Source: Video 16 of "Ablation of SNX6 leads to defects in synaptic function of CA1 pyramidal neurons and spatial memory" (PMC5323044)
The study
The authors use knockout mice, cultured hippocampal neurons and live imaging to ask what SNX6 does in brain neurons. SNX6 is known from other cells as an adaptor linking the dynein-dynactin motor to retromer, a complex that sorts cargo at endosomes. One protein they follow is Homer1b/c, a scaffold of the postsynaptic density in dendritic spines.

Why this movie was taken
It belongs to the tests of whether retromer has a part in Homer1b/c trafficking. Cultured mouse hippocampal neurons (no knockout mentioned) express mEmerald-Homer1c (green) and VPS35-6G-mCherry (red; VPS35 is a retromer core subunit). Live TIRF microscopy at 37°C, acquired at 2 frames/s; the printed clock runs from 0 to 216 s. Panels, left to right: merge, Homer1c, VPS35. Two white arrowheads mark sites chosen by the authors; the yellow arrowhead marks a spine position. Scale bar 1 µm.

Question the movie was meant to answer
How do Homer1c and VPS35 signals behave in dendrites over time, and what is their relation to each other?

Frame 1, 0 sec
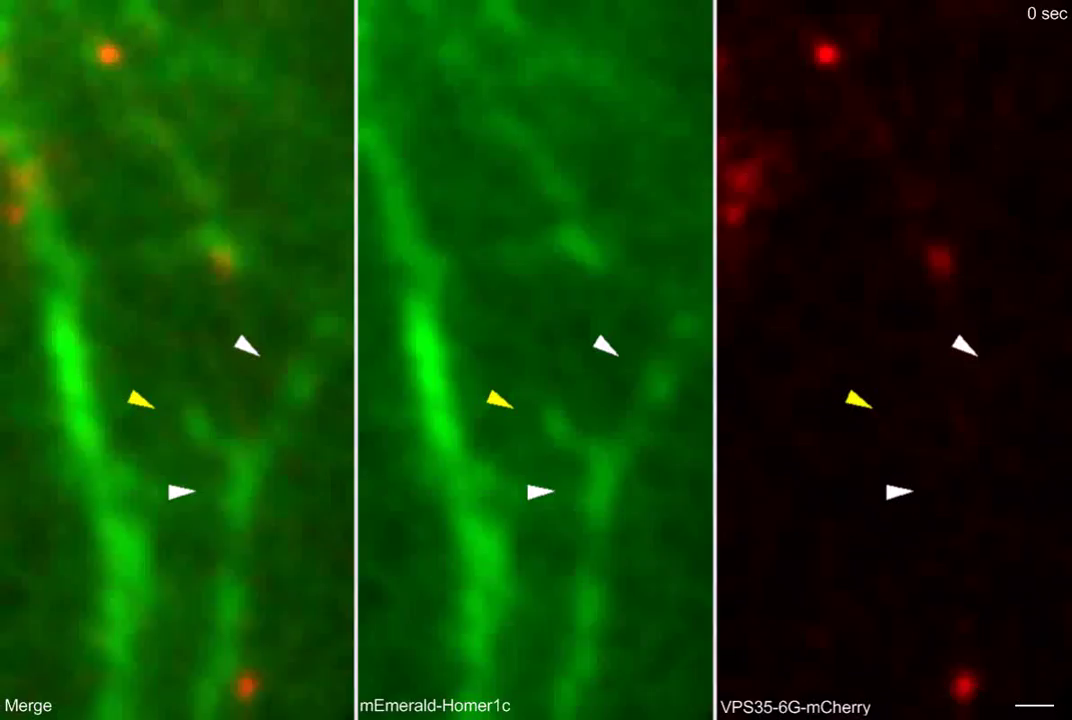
Homer1c is a cytosolic scaffold that crosslinks Shank, group I mGluRs and other partners in the postsynaptic density, so it has to travel from the dendrite shaft into spines. Retromer, whose core includes VPS35, works on endosome membranes, gathering transmembrane cargo for return to the plasma membrane or Golgi. Because Homer1c is not a membrane protein, it could ride on retromer carriers only indirectly, move on separate motor-driven carriers, or simply diffuse. The test is whether a Homer1c spot and a VPS35 spot travel together over time, since a single overlap could be chance.

At the start, Homer1c fills a thick dendrite and a thinner, forked process beside it, which suggests a large soluble or loosely bound pool. It is also concentrated in places: a small round spot in the upper arm of the fork near the upper white arrowhead, a modest knob at the tip of the short protrusion at the yellow arrowhead, and a patch above the fork. VPS35 is instead confined to a few puncta, probably endosomes, plus a cluster by the thick dendrite. One punctum overlaps the lower end of that Homer1c patch, but none stands out at the three marked sites. Most Homer1c therefore lies away from detectable retromer, although TIRF sees only structures near the coverslip.

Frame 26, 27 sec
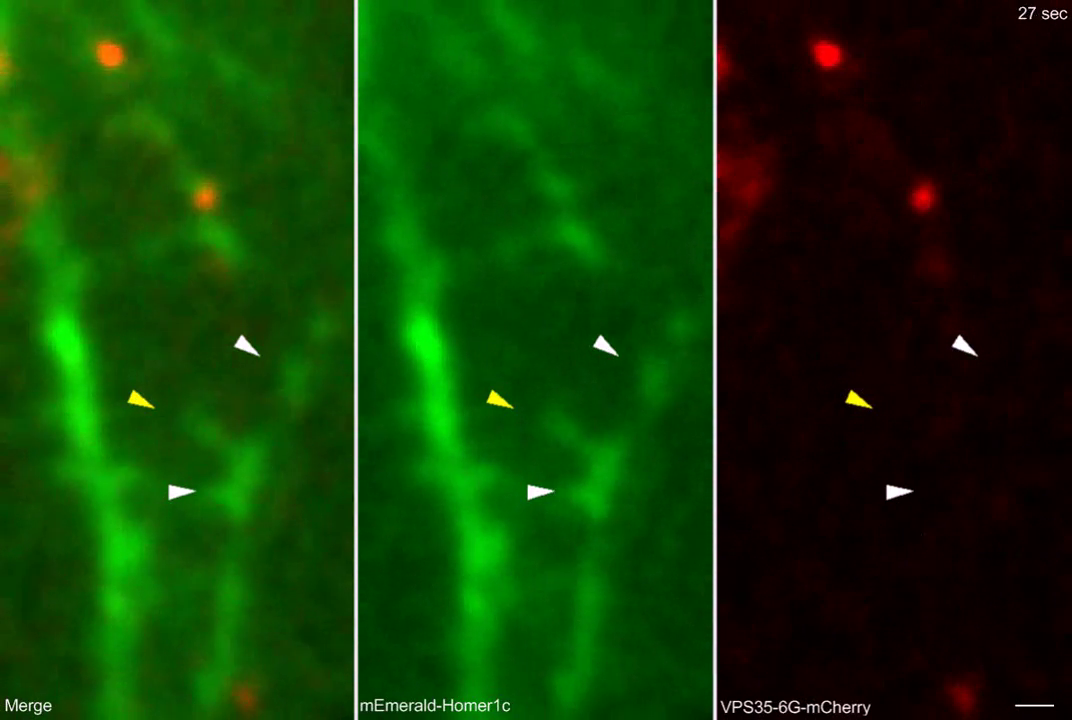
A VPS35-bearing carrier, probably an endosome, leaves a stationary Homer1c patch in one short run and then parks. It overlaps the patch for the first 3 s, then moves off along the thin Homer1c-filled process toward the more distant VPS35 punctum, ending about 1.7 µm away by 8 s and covering most of that in 4 s. A fast directed run followed by a pause fits motor transport on microtubules, but the motor cannot be identified here. The Homer1c patch stays where it was and no Homer1c spot leaves with the carrier, although a small amount could be hidden in the diffuse pool. Faint VPS35 is later seen behind it on the patch side, perhaps a membrane tubule or a second carrier.

The Homer1c spot in the upper arm behaves as a mobile cluster of its own: it drifts about 0.5 µm away from the fork by 14 s and is back near its starting place by 24–27 s, with no VPS35 above background on it. At the yellow-marked protrusion, Homer1c in the tip brightens until about 13 s and is dimmer by 27 s, while it fills a short side bulge at the lower white arrowhead more clearly. No distinct VPS35 punctum reaches either site, so local redistribution or shape and focus changes could explain both.

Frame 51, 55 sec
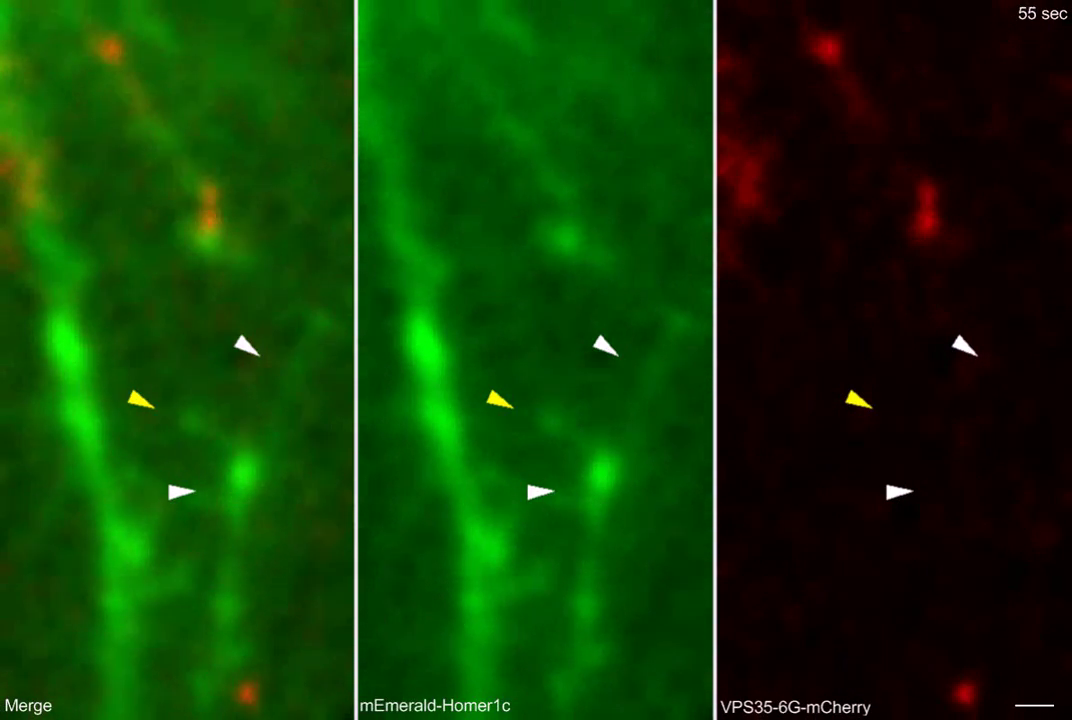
A Homer1c cluster now runs down the upper arm into the fork without detectable retromer. The spot near the upper white arrowhead shuttles within about 1 µm until 37 s, then stretches along the arm and travels about 2.5 µm to the fork by 43 s, reaching roughly 0.7 µm/s at the end. As it arrives, the fork brightens into a compact cluster, which lies beside the lower white arrowhead by 47 s, and only weak Homer1c patches remain in the arm. A fast directed run fits motor transport; the scaffold PSD-95, for example, depends on the kinesin KIF5 to reach dendrites (PMC6873588), but no motor is identified here. VPS35 along the whole trajectory stays at background, so a retromer carrier bright enough to see is not moving this cluster. The cluster does not pass into the yellow-marked protrusion: by 55 s it has moved about 0.4 µm back up the process, perhaps held by binding to local partners.

The parked VPS35 endosome creeps toward the upper Homer1c patch and, from about 49 s, becomes two-lobed, suggesting tubulation, fission or a second carrier arriving. Homer1c forms a rounder spot right beside it. This is close apposition, but not yet shared movement.

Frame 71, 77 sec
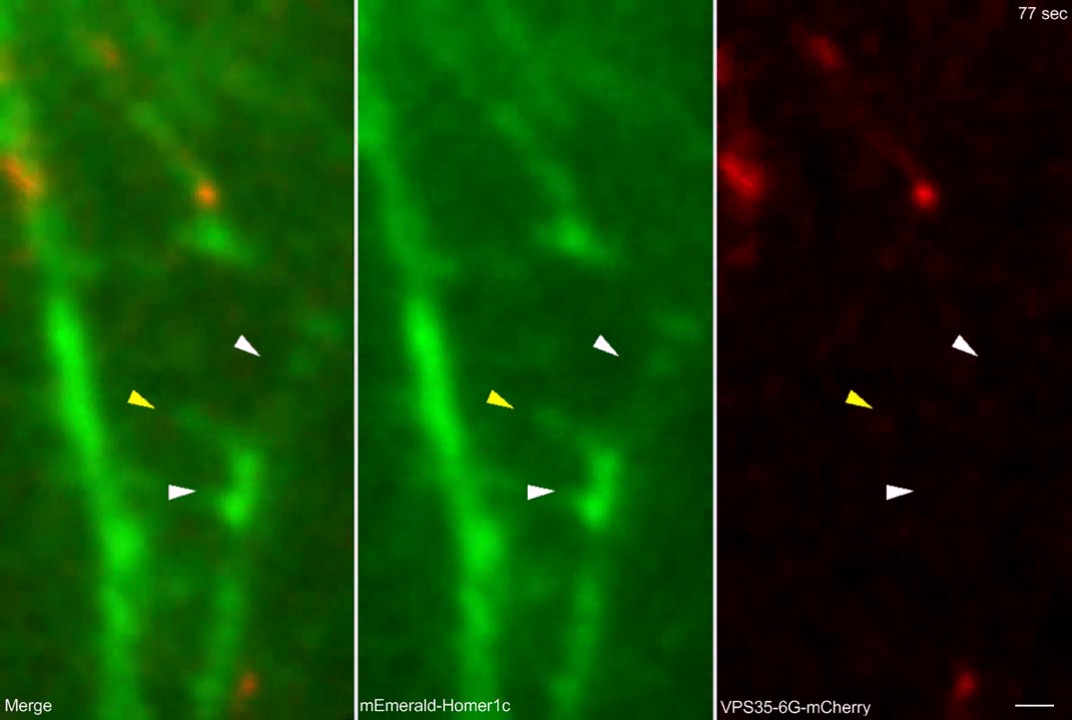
The VPS35-bearing endosome now draws back from the upper Homer1c patch, and the patch does not follow. It stays stretched or double-lobed until about 66 s, then collapses into one compact spot near the former upper lobe. The lower lobe's position was about 0.7 µm closer to the patch. A retracting tubule or reunited pair of vesicles fits better than lasting fission, although one vesicle leaving the TIRF field is possible. A faint VPS35 strand trails from the spot back along the process, either a tubule or a dim neighbouring structure. The Homer1c patch changes shape but holds its place, so their earlier contact looks like passing proximity rather than stable attachment.

At the fork, the Homer1c cluster shifts back about 0.5 µm by 69 s and a little further by 77 s, elongating along the process so that its brightest part ends just below the lower white arrowhead. This reversal could reflect two-way transport, loose assembly or local shape change. Faint Homer1c patches come and go in the upper arm, and still no distinct VPS35 punctum accompanies the cluster.

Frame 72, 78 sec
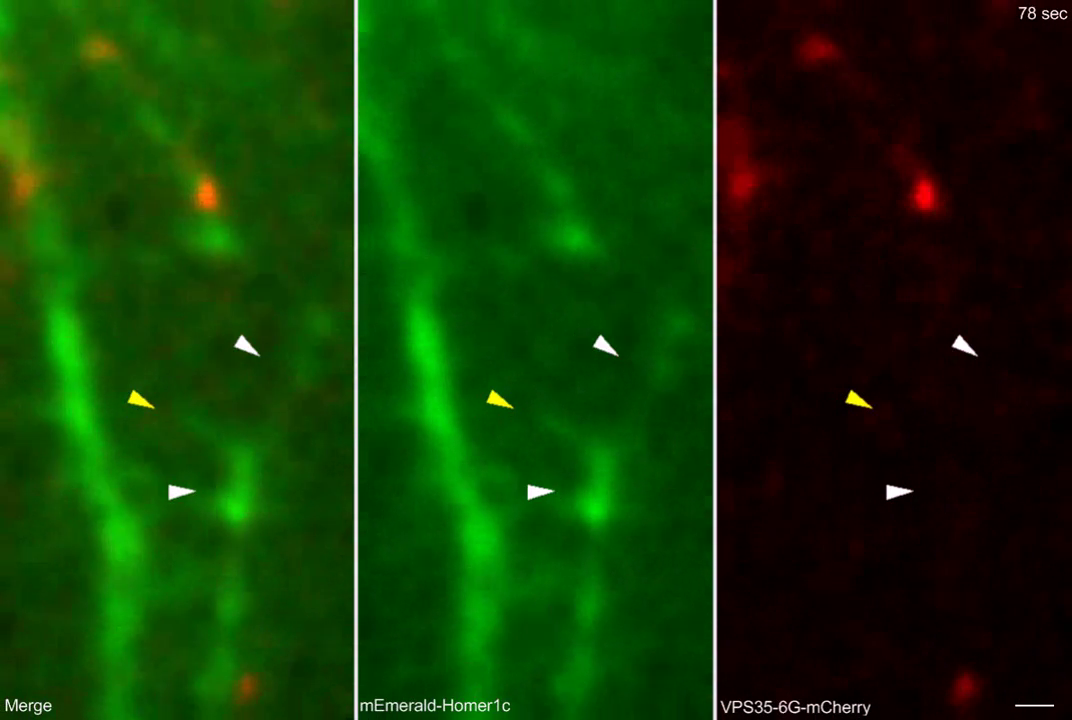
Over this single second neither protein makes a clear directed move, and Homer1c and VPS35 remain on separate structures. The VPS35 endosome stays parked beside the upper Homer1c patch. Its spot looks slightly brighter and more elongated, and the VPS35 strand behind it is now clearest close to the spot. A tubule being drawn in could do this, but so could a small shift in depth within the TIRF field. The Homer1c patch again holds its place, consistent with apposition and no shared transport.

The VPS35 cluster by the thick dendrite changes from an oblique band to a dimmer, more compact spot with diffuse signal above it. Several endosomes shifting near the membrane could explain this, but one second is too short to separate that from flicker. At the fork, Homer1c is still brightest just below the lower white arrowhead, with a weaker extension up the process and no distinct VPS35 punctum, so its accumulation there still needs no visible retromer carrier.

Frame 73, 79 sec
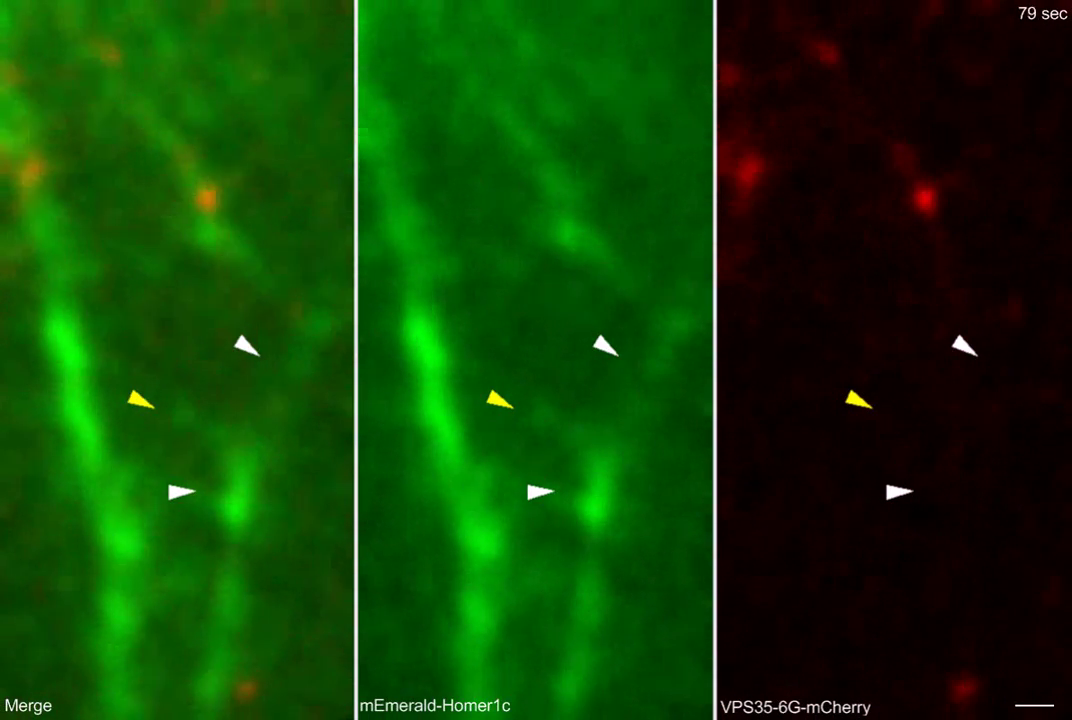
The VPS35 endosome stays parked beside the upper Homer1c patch, but its outline changes as if membrane were being drawn into extensions. The main spot is rounder and dimmer, and the signal behind it now forms a faint knob about 1 µm back along the process. A much weaker strand also appears on the patch side. Retromer-coated endosomes in other cells put out tubules, so this could be a new one. However, other VPS35 puncta dim as well, so part of the change may be flicker, and the strand is barely above background.

The Homer1c patch becomes less compact and spreads a tail about 1 µm further along the process, away from the endosome. The strand and tail point broadly the same way but do not clearly overlap, so this is still not shared transport. A faint VPS35 speck appears near the Homer1c in the upper arm, too weak to call a carrier from one frame. The fork cluster holds its place without distinct VPS35.

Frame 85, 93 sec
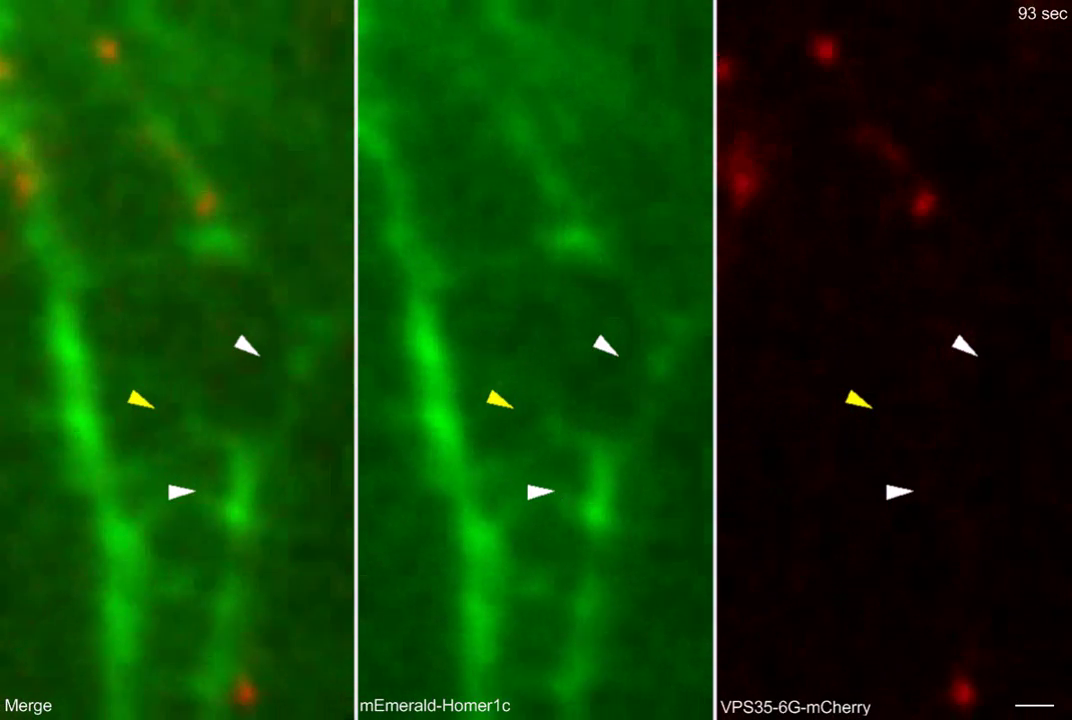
The VPS35 endosome stays docked beside the upper Homer1c patch, and the strand behind it now looks like a real VPS35-bearing structure. It recurs through most of the interval, usually brightest about 1.3 µm behind the endosome, and by 93 s reaches more than 2 µm back along the process. A retromer-bearing tubule growing from the endosome fits, although a dim gap near the spot means a separate elongated carrier is possible. The main spot is dimmer at 93 s, but VPS35 brightness fluctuates from second to second, so this need not be membrane loss. A much weaker strand on the patch side comes and goes too, as if VPS35 lined the process beyond the patch; the speck in the upper arm does not persist.

The Homer1c patch loses its tail within 2 s and ends flattened across the process, still in place. Homer1c is remodelled here while the VPS35 strand extends the other way, which argues against the strand pulling it along.

In the upper arm, patchy Homer1c becomes a continuous streak toward the fork at 88–90 s, then breaks up. Homer1c may spread along the arm, or the arm may approach the coverslip. The fork cluster compacts at 84–86 s and lengthens again, without distinct VPS35.

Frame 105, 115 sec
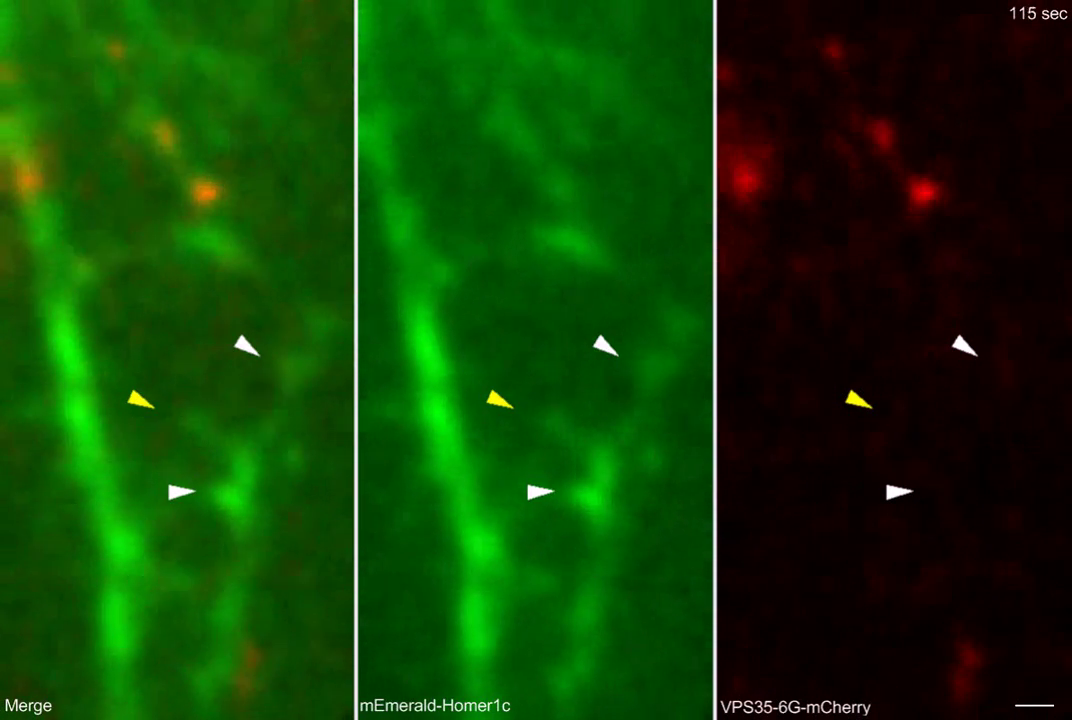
A small Homer1c cluster leaves the lower process and moves past the fork without detectable retromer. From 106 s it breaks away from the lower process, swings out on the side facing away from the thick dendrite, passes the fork at 111–112 s and by 115 s lies beside the base of the upper arm, about 3.6 µm from where it began. It averages about 0.4 µm/s with faster steps, which fits motor-driven transport and runs opposite to the cluster that came down the arm earlier. VPS35 on its path stays at background. Because it travels up to about 1 µm beside the bright process, it may be in a neighbouring fine neurite.

The VPS35 strand behind the parked endosome resolves into a separate body: a knob at 104 s and a distinct spot nearly 2 µm back by 115 s, having drifted about half a micrometre along the process while the endosome kept near its place. Budding of a tubule fits, but fission is not proven and a second small endosome would look the same. The upper Homer1c patch stays put.

The main fork cluster moves only slightly up the process. By 115 s Homer1c fills the side bulge and, faintly, the yellow-marked protrusion, with no distinct VPS35 there. At the lower edge of the field, a VPS35 punctum lengthens into two lobes at 114–115 s.

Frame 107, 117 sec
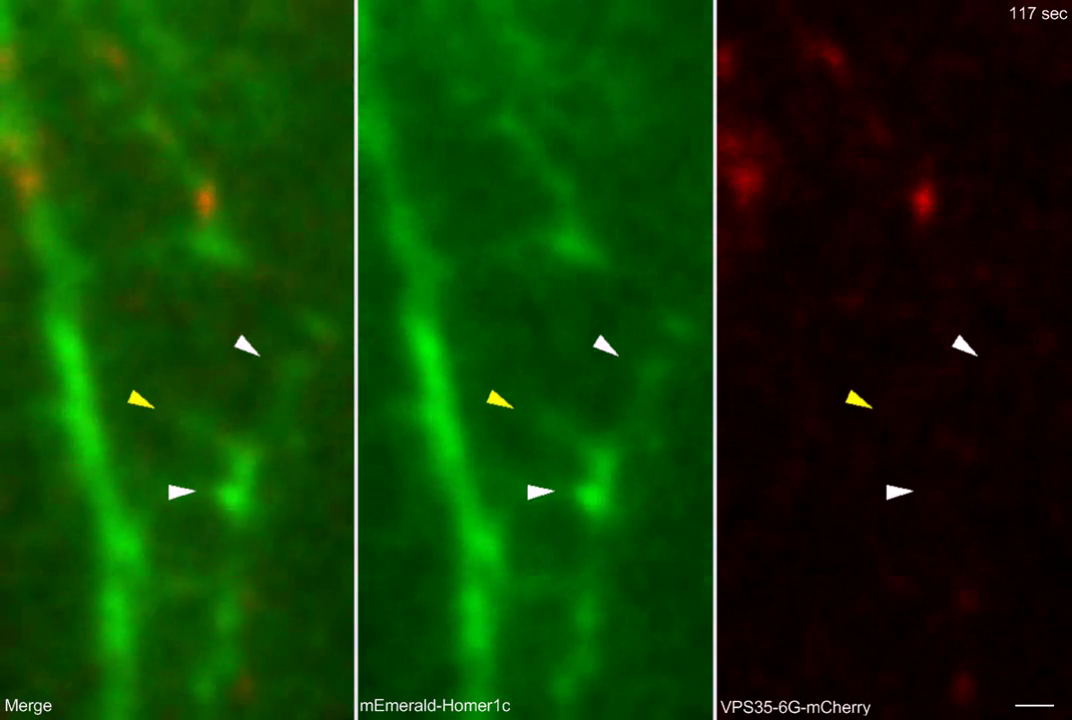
A VPS35-bearing carrier splits off in the lower process and runs toward the fork. The punctum there is two-lobed at 115 s; by 117 s one lobe has advanced about 1.5 µm while the other stays behind, a speed near 0.7 µm/s. Fission followed by motor-driven transport fits, although two closely packed endosomes separating would look the same. No Homer1c spot moves with it, and its path lies slightly beside the Homer1c-filled process.

The rear VPS35 spot behind the parked endosome, distinct at 115 s, dims close to background by 117 s. Overall VPS35 brightness fluctuates from one second to the next, so this need not mean that it left or was reabsorbed, and fission remains unproven. The endosome itself shifts only about 0.2 µm toward the upper Homer1c patch and lengthens along the process, too little to call transport.

The Homer1c patch stays put and becomes more triangular. The small Homer1c cluster that passed the fork moves a little further beside the upper arm and fades. At the fork, Homer1c remains concentrated in the side bulge by the lower white arrowhead, and a faint strand reaches toward the yellow-marked protrusion, with no distinct VPS35 at either site.

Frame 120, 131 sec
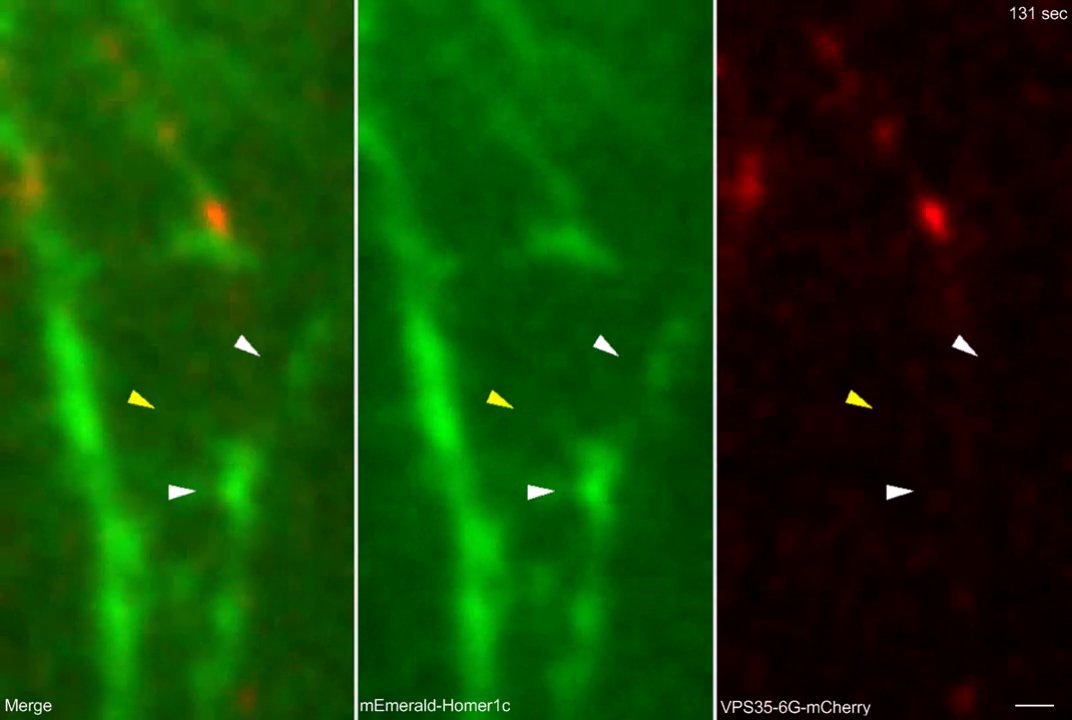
The VPS35 endosome takes a small step of about 0.5 µm toward the upper Homer1c patch by 121 s, then stops at the patch's edge, overlapping it around 124 s. It dims and stretches along the process while moving, and by 129–131 s it is bright and compact again. A short motor-driven pull fits, as does a tubule extending and then being reabsorbed, though depth changes in TIRF could add to the dimming.

The faint VPS35 spot about 2.6 µm behind it keeps reappearing at the place where it dimmed at 117 s. It therefore looks like a nearly stationary, dim endosome or tubule tip rather than a carrier that left. The weak strand toward the upper white arrowhead also returns but carries no distinct spot. In the lower process, the advanced VPS35 carrier pauses until about 121 s and is then lost, while its partner stays near the edge of the field.

The upper Homer1c patch stays put and flattens sideways as the endosome reaches it, so the two are closer but still not travelling together. At the fork, Homer1c lengthens along the process and fades from the yellow-marked protrusion, without distinct VPS35 at either site.

